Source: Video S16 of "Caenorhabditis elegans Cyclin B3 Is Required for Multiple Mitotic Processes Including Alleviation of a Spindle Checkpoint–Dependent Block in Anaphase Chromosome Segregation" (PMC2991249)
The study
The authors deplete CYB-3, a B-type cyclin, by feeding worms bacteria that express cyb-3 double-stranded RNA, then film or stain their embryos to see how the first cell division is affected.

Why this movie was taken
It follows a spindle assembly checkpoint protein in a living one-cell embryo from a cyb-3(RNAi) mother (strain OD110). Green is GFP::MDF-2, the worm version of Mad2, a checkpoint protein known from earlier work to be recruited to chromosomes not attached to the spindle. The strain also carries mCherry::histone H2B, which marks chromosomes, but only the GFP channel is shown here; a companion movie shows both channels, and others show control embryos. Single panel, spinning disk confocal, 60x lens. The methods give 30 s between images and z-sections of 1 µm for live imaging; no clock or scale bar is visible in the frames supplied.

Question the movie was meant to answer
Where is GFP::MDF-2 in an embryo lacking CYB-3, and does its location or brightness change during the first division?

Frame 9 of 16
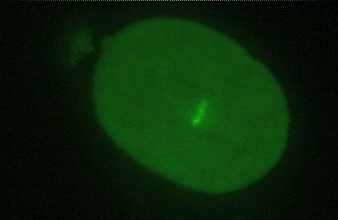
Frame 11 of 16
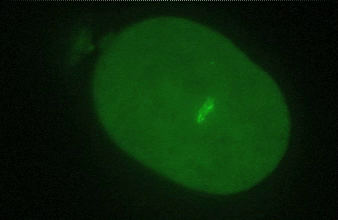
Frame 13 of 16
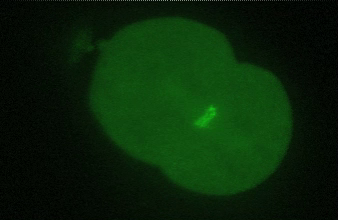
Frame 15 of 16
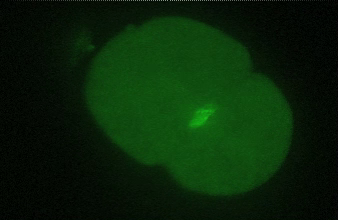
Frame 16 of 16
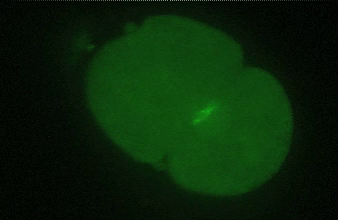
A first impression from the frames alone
MDF-2 stays strongly bound to an aligned, bar-shaped plate. The frames show GFP::MDF-2 concentrated on a single bar lying across the long axis by frames 8-9 and still on one mass in frame 16. By established knowledge, kinetochores shed Mad2 as microtubules attach end-on. In the notes, the control plate keeps only about 0.2 of the cytoplasmic level, against about 0.8-1.1 here. The inference is that gathering chromosomes into a plate and silencing the checkpoint have come apart. CYB-3 could be needed for end-on attachment, for stripping MDF-2 from attached kinetochores, or for a step after attachment. This channel cannot separate these.

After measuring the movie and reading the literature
Checkpoint protein stays on lined-up chromosomes without CYB-3
In one worm embryo lacking cyclin B3, a protein that signals "wait" stays on the chromosomes for minutes after they line up, whereas in the one control embryo it is mostly gone by then; the source paper already reports this as a main result.

In this CYB-3-depleted one-cell embryo GFP::MDF-2 begins as a nuclear haze, gathers on the chromosomes, and stays there after they form a plate: 9 of 9 plate frames in one embryo. No second cyb-3 embryo with MDF-2 is supplied, and the tests that would give the cause (kinetochore marker with MDF-2, turnover, cold-stable fibres) cannot be run here.

Inside the histone mask the plate carries 0.78-0.89 cytoplasmic units in frames 8-15, against 0.23 and 0.18 on the control plate. The same mask moved around the cytoplasm never exceeds 0.16. The control plate is also slightly above its own null, so MDF-2 is much reduced there, not shown to be absent. One smc-4(RNAi) embryo loses the signal as the control does. The embryos start alike, with nuclear peaks of 0.56 and 0.55, and bleaching and saturation are minor.

Some measurements qualify the description. The last frame falls to 0.55. Frames 10, 12 and 15 are broad, not bar-like. And 17-43% of the GFP mass lies outside the bright histone signal, partly blur and partly a dim-histone patch.

The cautious interpretation, that gathering into a plate and checkpoint silencing have come apart, is supported, mostly by the wider paper. The long metaphase needs mdf-1, 3F3/2 persists, and dynein and dynactin stay on chromosomes. Losing a dynein inhibitor restores timing in dilute cyb-3(RNAi), but also untwists the kinetochores: 5/5 twisted becomes 0/3. That rescue therefore fits either cause. The authors favour failed stripping while conceding attachment defects. I put stripping or silencing at 0.5 and attachment at 0.4. A later worm study adds caution: without NUD-2, MAD-1 rises to 333% on metaphase kinetochores, yet attachment defects were blamed and no streaming was seen in controls. Direct APC/C activation, the fly model, fits poorly because the worm arrest depends on the checkpoint.

None of this is new. The paper states that MDF-2 'remained on chromosomes throughout the prolonged metaphase', and Figure 5A shows what appear to be frames of this movie. What is added is a number for one cyb-3 and one control embryo. Dynein localisation and separate kinetochore staining, which the first reader proposed, were already done there. The dim-histone patch is a curiosity in one embryo, not a finding.

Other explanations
1. Faulty attachment keeps the checkpoint legitimately on (0.4). For: twisted BUB-1/HCP-1, 3F3/2, congression defects, unpublished Aurora B increase. Against: pole separation holds at the control metaphase length, and chromatids segregate when the checkpoint is removed. Not separable here.
2. Retention is only a consequence of a long metaphase, e.g. APC/C not activated as proposed for fly CycB3 (0.07). Against: control MDF-2 has already fallen by frames 9-10, before anaphase, and the worm block needs the checkpoint whereas the fly arrest does not.
3. Signal on spindle or membrane remnant (0.02). Against: overlap with H2B. For: a diffuse haze exists early and may supply the control residue.
4. Display, bleaching, focus or expression artefact (0.01). Against: cytoplasm 82 versus 75, nuclear peaks 0.56 versus 0.55, shifted-mask null.

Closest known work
PMC2991249 (opened): the source; same result, same embryo. Nothing is left as new except numbers for its picture.
PMC5818066 (opened), nearest other paper: C. elegans nud-2 null has GFP::MAD-1 at 333% and SPDL-1 at 273% of control on metaphase kinetochores. Same: checkpoint proteins over-accumulate when kinetochore dynein is impaired. Differs: no one-cell delay; no poleward streaming seen in controls; attachment defects blamed, which weakens a pure stripping reading.
PMC3411242 (opened by passages): extra cyb-3 copies make anaphase timing variable; repeats the source's dynein-removal model; no MDF-2 imaging seen in those passages.
PMC7660922 (opened by passages): fly CycB3 activates APC/C; its arrest is checkpoint-independent, unlike the worm.
PMC4956306 (not opened; abstract opening): dynein LIC2 helps inactivate the checkpoint.

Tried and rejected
Bleaching, saturation, duplicated frames, expression difference: rejected. My earlier reading that the control plate is at background was wrong: it is just above a shifted-mask null. GFP off the chromosomes: blur plus dim-H2B chromatin, not fully separable. Two sister kinetochore lines: no clean double peak, uninformative at this blur. Frame 16 drop as checkpoint slippage: one frame, not claimed. No open later paper re-imaging MDF-2 after cyb-3 loss surfaced, which is a search result, not proof of absence.

